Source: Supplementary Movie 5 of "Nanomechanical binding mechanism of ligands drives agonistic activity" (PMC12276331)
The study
The authors use force spectroscopy and high-speed atomic force microscopy (HS-AFM) to compare how subclasses of the human antibody ChiLob 7/4 and the trimeric ligand hCD40L interact with the receptor hCD40.

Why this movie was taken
It shows the hIgG1 subclass, chosen for its flexible hinge, with the soluble extracellular part of hCD40. The purified proteins were pre-mixed and put on mica in buffer; there are no cells and no fluorescent label. Single panel; the orange colour scale shows surface topography, brighter being higher. The authors drew a y-shaped outline on the antibody (Fc region and two Fab arms). Their key: purple circles mark monovalent antibody:hCD40 bonds, magenta circles bivalent bonds, white circles an unbound state. The small solid symbols on the ends of the outline (white disc, magenta diamonds) are not explained. Printed clock 0 to 16.165 s, 62 frames, about 0.27 s apart. Scale bar 10 nm.

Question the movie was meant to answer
How does a single hIgG1 molecule interact with hCD40 over time, and with which parts of the antibody?

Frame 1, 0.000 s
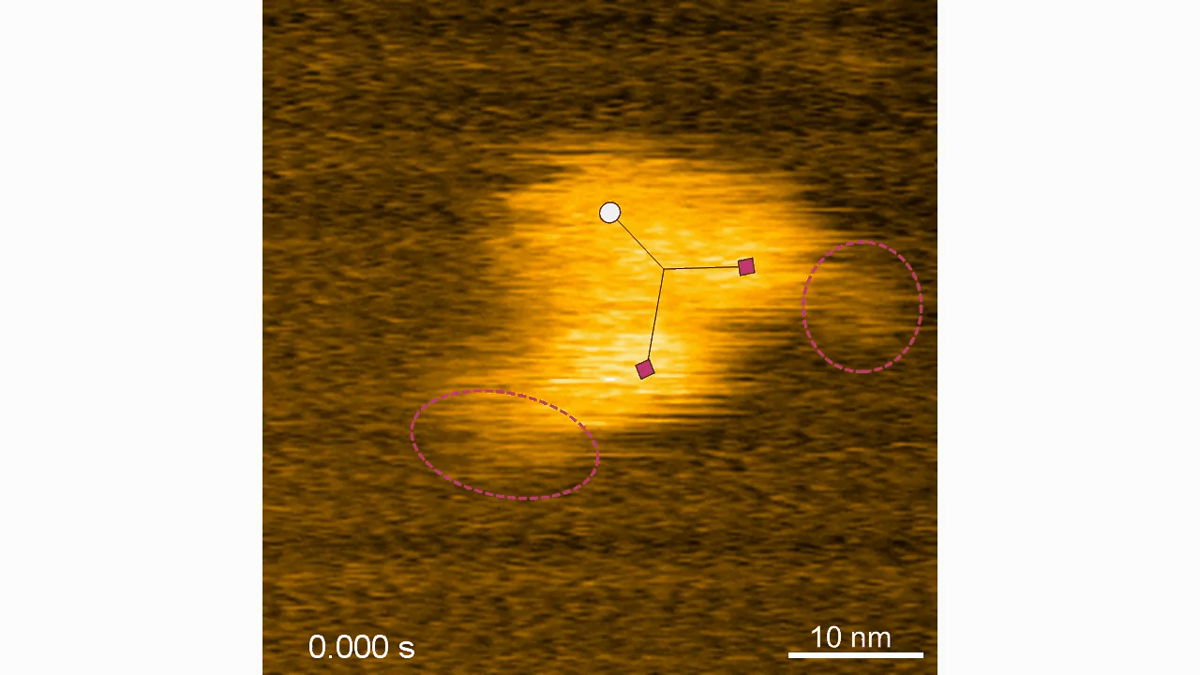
A single hIgG1 antibody appears to be holding hCD40 on both Fab arms at once. IgG1 has two antigen-binding Fabs joined to an Fc by a flexible hinge, so the arms can swing independently. hCD40 is a slender receptor built of cysteine-rich domains; it self-assembles through its extracellular part even without ligand [PMC5386471], and the authors describe assemblies of different sizes, so each partner here may be one receptor or several. On B cells, ligand or antibody must cluster CD40 to trigger signalling. In other work ChiLob 7/4 is a much stronger agonist as hIgG2, especially its compact, stiff form, than as hIgG1 [PMC4297290], and hinge flexibility of anti-CD40 IgGs runs inversely to agonism [PMC6765011]. Here there is no membrane or signalling, only purified proteins on mica.

The antibody is a tall mass roughly 20 nm across, somewhat larger than an IgG, probably because the tip broadens it. Its lobes are barely resolved; the authors' outline supplies the y shape, with the white disc marking Fc and the diamonds the Fabs. In their other recordings a diamond changes fill with its bond state, so two magenta diamonds mean bivalent. Beyond the lower Fab a lower lobe merges with the antibody. Beyond the other lies a fainter patch, about a third as bright as the antibody on the height scale and clearly above the mica. Touching outlines fit bonds but, with tip broadening, do not prove them.

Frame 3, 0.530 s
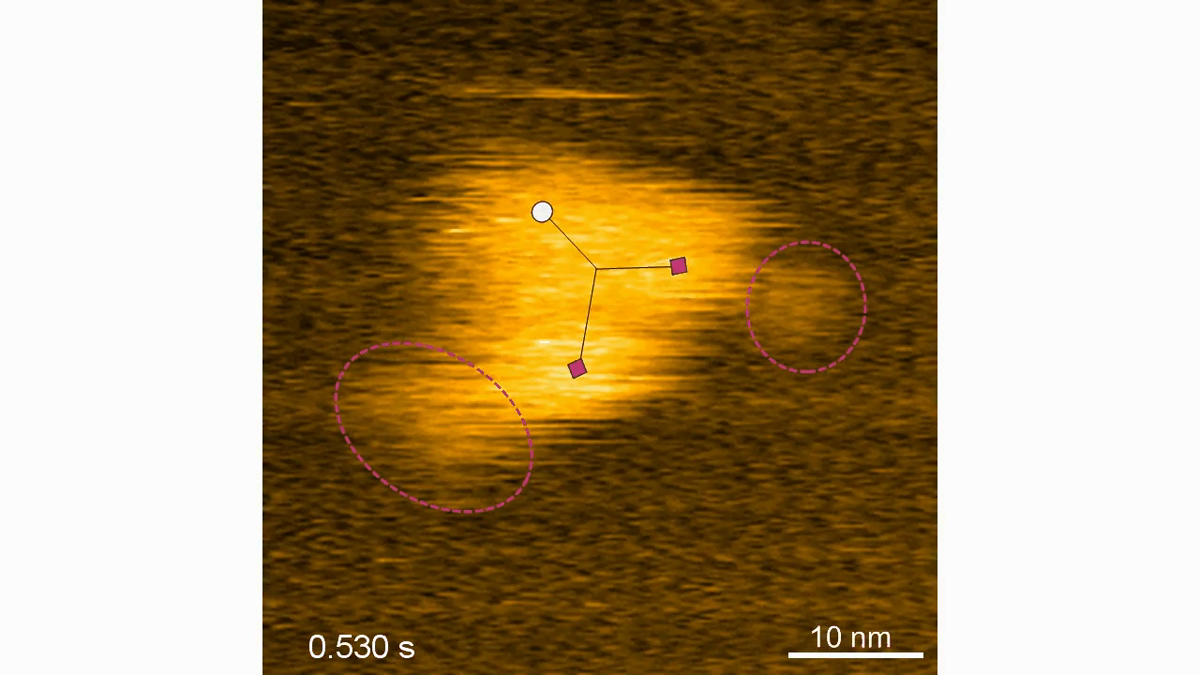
Both Fab arms still appear to hold hCD40, and nothing inside the complex has visibly rearranged. Between 0.265 and 0.530 s the antibody and both hCD40 patches shift together by about 4.5 nm, each patch keeping its place relative to the antibody to within about half a nanometre. An extremely faint spot on the mica near the edge of the field appears to shift by a similar amount, which would make this a movement of the sample under the tip, though on this one scan the spot is close to the noise.

The lobe beside the lower Fab has not really changed position or tilt: the authors' circle becomes larger, but the lobe stays centred where it was, so there is no sign of hCD40 pivoting yet. The other patch stands out a little better from the mica and connects to its Fab by a saddle well above background. The slight swing drawn for the nearby arm reverses by 0.530 s, so it shows no hinge rearrangement.

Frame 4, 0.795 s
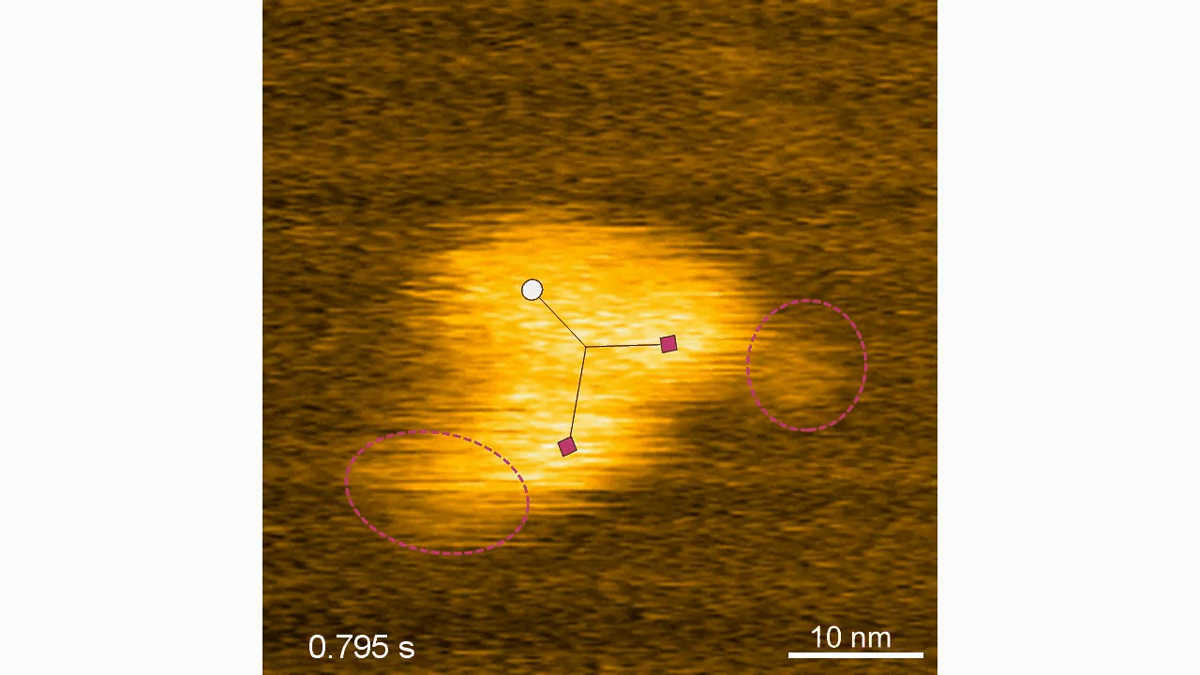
Both Fab arms probably still hold hCD40, and the complex is staying put on the mica while the sample moves under the tip. Antibody and hCD40 patches jump together by about 5 nm, and a faint spot on the bare mica, some 25 nm away, travels about the same distance in the same direction. Separate molecules do not slide in step like that, so this is best read as sample movement, not as an antibody dragging its receptors.

Within the complex, the lower lobe and the other patch keep their positions relative to the antibody to within about 0.3 nm, so neither a loose tether nor pivoting is visible. The outline keeps the same angles, so there is no evidence of hinge bending. The three-armed form is a little clearer in this scan, with a low notch between the Fabs. The fainter hCD40 is joined to its Fab by a saddle rather than cut off by bare mica, but the contact itself remains unresolved because the tip broadens both objects.

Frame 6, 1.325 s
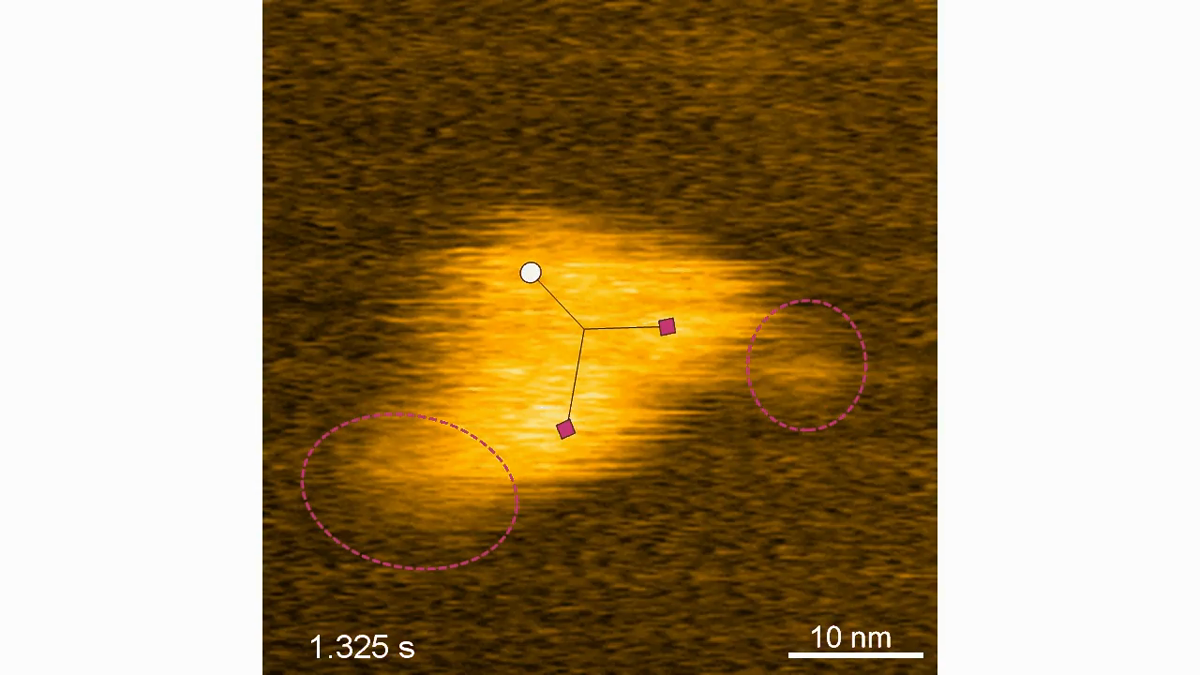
Both Fabs probably still hold hCD40, and the complex remains one quiet assembly. The antibody shifts by less than 1 nm over these two scans, close to what can be judged against the faint mica spot. The lobe beside the lower Fab stays within about half a nanometre of its place relative to the antibody; the authors' circle is drawn farther out and larger than before, but its outer part lies over nearly bare mica, so the bound hCD40 has not visibly spread or swung.

The clearest change is beside the other Fab, where the patch and the saddle joining it to the arm both become somewhat higher at 1.060 s. Its hCD40 may have risen or moved against the Fab, which would suit an attached receptor, but the change is small enough for scan-to-scan variation. The outline's angles are unchanged, giving no evidence of hinge bending.

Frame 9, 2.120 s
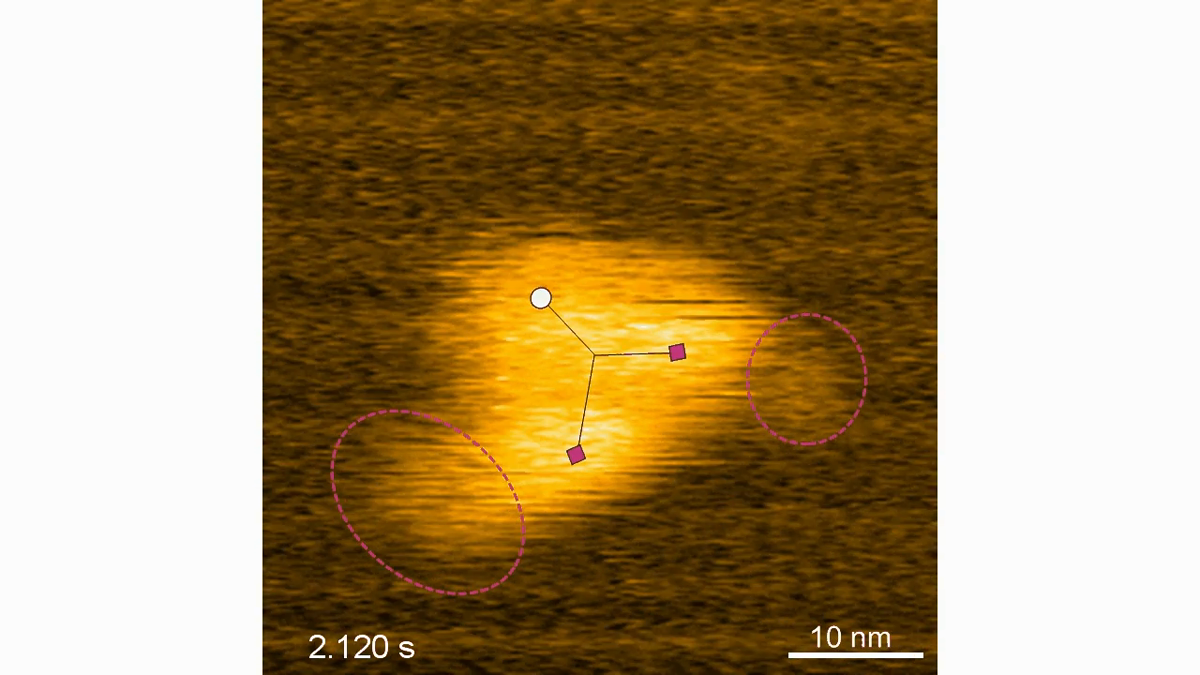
Both Fabs probably still hold hCD40, with no lasting rearrangement. The antibody shifts by about 1 to 1.5 nm over three scans, within what the noisy mica spot can follow, so motion of the complex over the surface is not established. The lower lobe becomes slightly lower but keeps its place beside its Fab to within about half a nanometre; the tilt and retreat suggested by the redrawn circle are not present in the lobe itself.

The other Fab is streaky at its outer edge at 1.855 s, probably because that arm or its hCD40 moved, or was dragged by the tip, between scan lines. By 2.120 s the edge is cleaner and the patch lies about 1 nm closer to the antibody's centre than in the streaky scan, which is near the scatter. Brief mobility at the arm tip is plausible; attachment of this hCD40 is neither strengthened nor weakened. The outline's angles still show no hinge bending.

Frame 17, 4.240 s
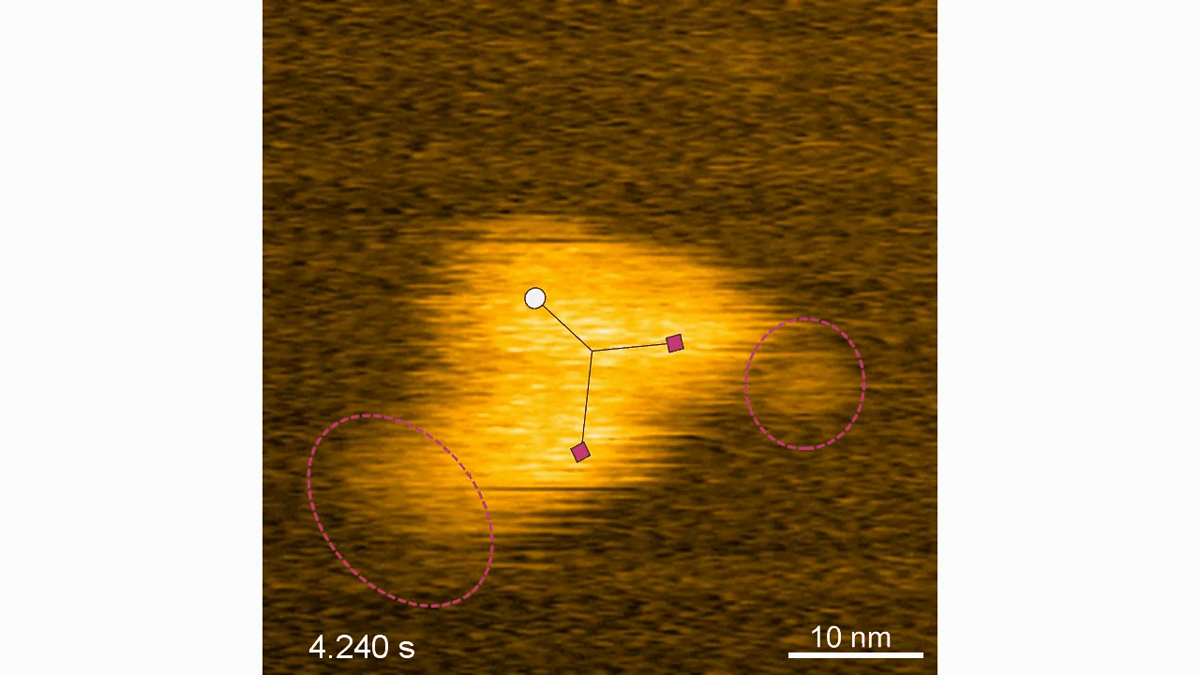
Both Fabs probably keep hold of hCD40 for another two seconds while the antibody stays almost in place. The outline turns only 3–4° by 2.385 s and then stays unchanged, too little to separate from placement error, so neither whole-molecule turning nor hinge bending is established.

The lobe beside the lower Fab varies in height from scan to scan but stays put relative to the antibody to within about 0.3 nm. The circle around it is drawn about 2 nm farther out from 3.445 s in several scans, yet the lobe does not follow, so this hCD40 has not extended over the mica.

The other hCD40 also keeps its place. On the open mica, the faint spot followed earlier remains, whereas a second, even fainter one nearer the complex is lost by about 2.6 s. Small unattached material can therefore either leave or stay on mica, so the patch's persistence beside its Fab is compatible with a bond but does not prove one.

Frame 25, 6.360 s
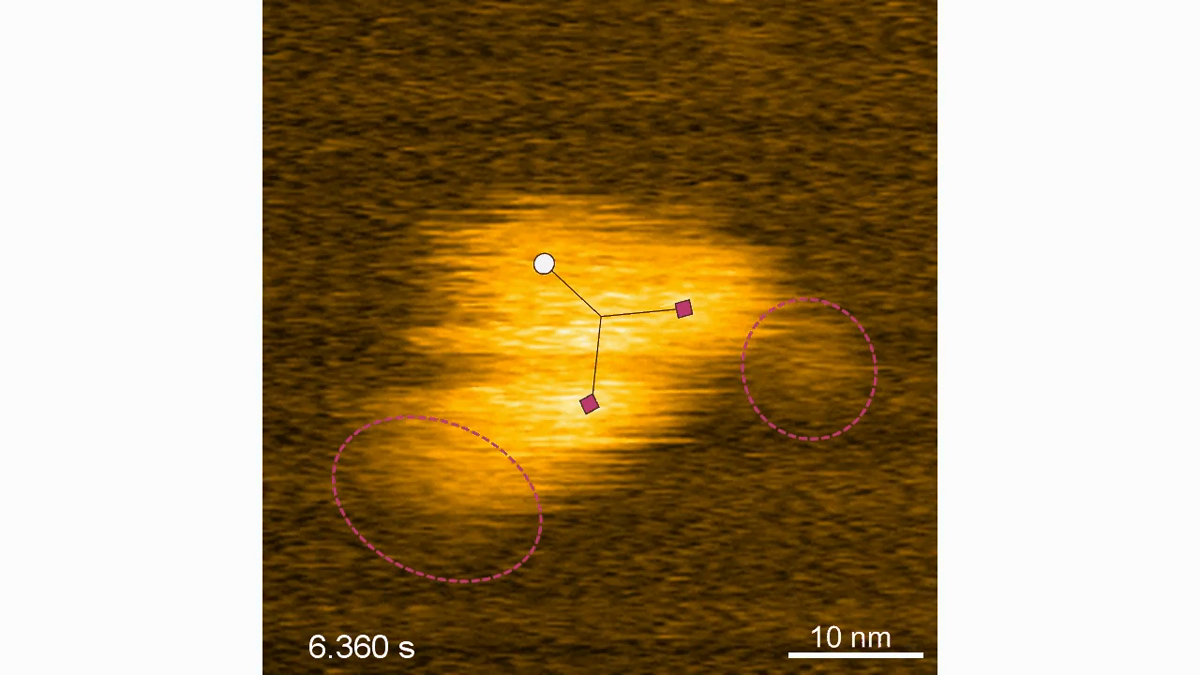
Both Fabs probably still hold hCD40, and the changes now are in height more than position. From 5.300 to 6.095 s the lobe beside the lower Fab stands somewhat higher, and at 5.830–6.095 s this Fab's tip is the tallest part of the complex; by 6.360 s the lobe has begun to subside. The bound hCD40 or the Fab above it may have lifted slightly from the mica, though changing tip force could do the same. The lobe keeps its place relative to the antibody to within about half a nanometre, so the large swing suggested by its redrawn circle did not happen.

At 5.830 s the antibody as a whole looks turned by about 6°, less than half the turn drawn. At 6.095 s the outline opens the Fab–Fab angle by about 15°, but the antibody's own shape hardly changes, and the angle is back by 6.360 s. Hinge flexing in this interval is therefore not demonstrated. The fainter hCD40 stays beside its Fab throughout.

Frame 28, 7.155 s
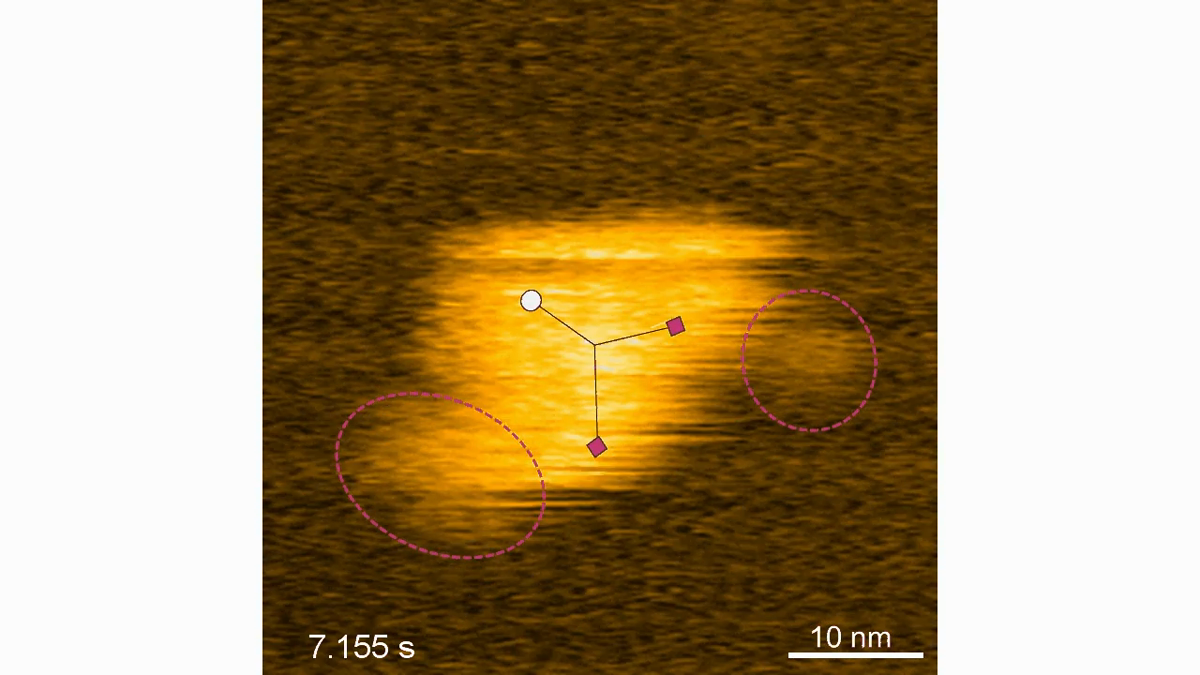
Both Fabs probably still hold hCD40 while the complex stays in place. Over these scans the antibody moves by no more than about half a nanometre, so it does not swing back toward its receptors; only the hand-placed outline and circles do. The fainter hCD40 and the lower lobe keep their positions relative to it.

The lower lobe dips in height at 6.890 s and recovers at 7.155 s without losing contact with its Fab, so one weak scan is not release. At 6.890 s the outline turns about 10° and the other arm is drawn longer once, but that Fab reaches no farther than before. At 7.155 s an abrupt, tall step crosses the top of the antibody and the molecule looks turned by about 6°; it was probably shifted or nudged by the tip partway through the scan, so its pose there is uncertain.

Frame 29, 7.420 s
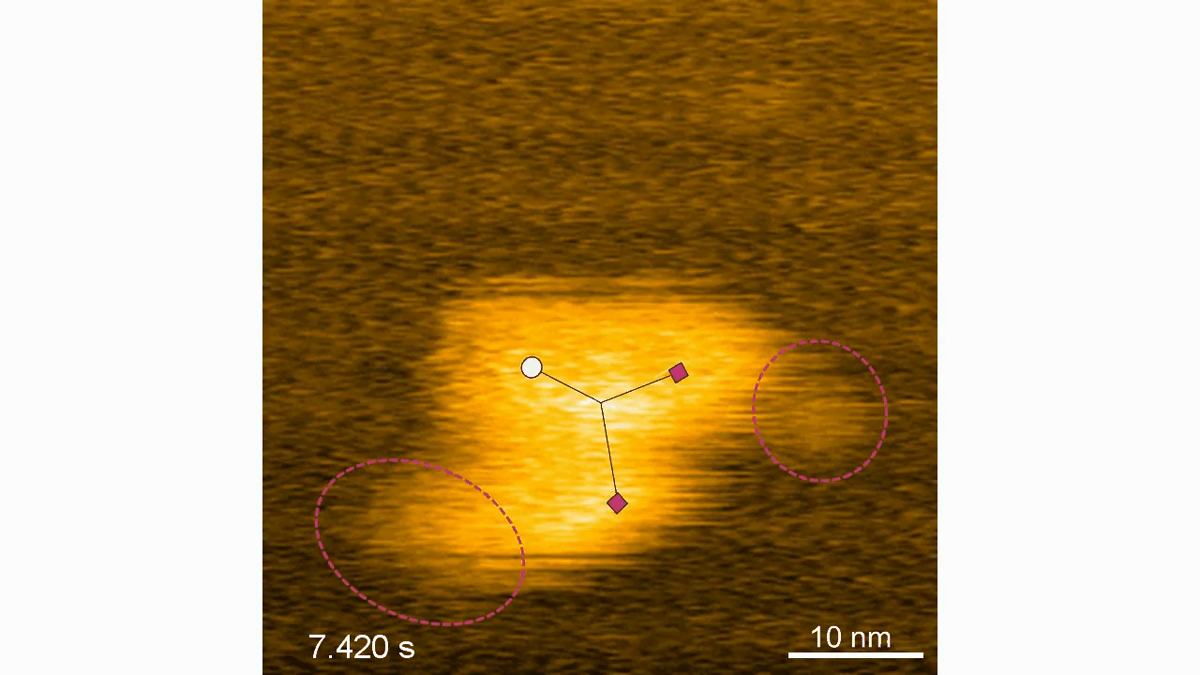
Both Fabs probably keep hold of hCD40 through a jump that belongs to the sample and not to the molecules. Antibody and hCD40 patches all move about 5 nm the same way, and the faint spot on the open mica, which is not part of the complex, moves nearly as far in that direction. The complex therefore stays essentially where it was on the surface, and the shared motion says nothing about bonds.

Relative to the antibody, both hCD40 patches keep their places to within about 0.6 nm. The lower lobe is lower in this scan but still joined to its Fab; the circle drawn farther out is not matched by the lobe, so no outward pivot is visible. The outline turns about 8° with its arms together, but the antibody's shape turns no further than in the last scan. There is no sign of hinge bending.

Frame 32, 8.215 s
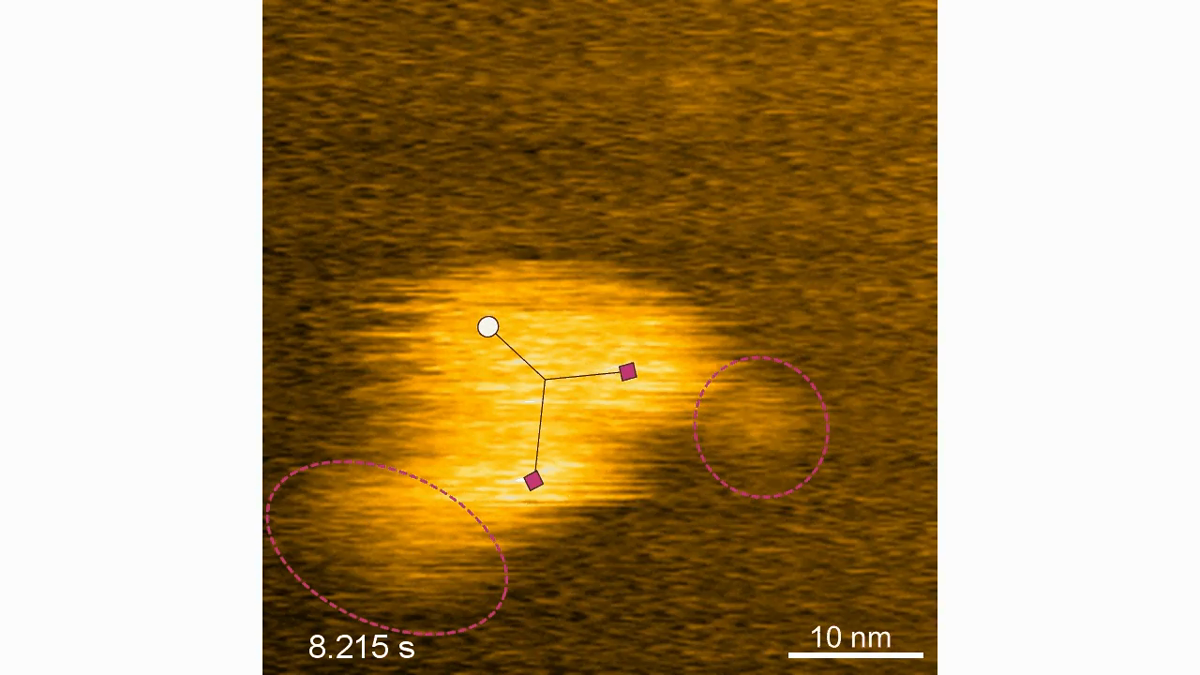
Both Fabs probably keep hold of hCD40, and what changes most is how cleanly the complex is recorded. At 7.685 s the antibody looks lower and flatter, particularly at the lower Fab, and the lobe beside it is weak; by 7.950 s both recover in nearly the same position. That fits a Fab and its hCD40 briefly mobile, or briefly pressed down by the tip, without release.

The outline turns by about 20° at 7.950 s, but the antibody's shape turns by only a couple of degrees, so this rotation is not supported by the molecule itself. At 8.215 s antibody, hCD40 patches and the faint spot on open mica all move about 4 nm the same way: the sample moved, not the complex over the mica. The fainter hCD40 keeps its place relative to the antibody to within 1 nm, which sample movement would give whether or not it is bound.

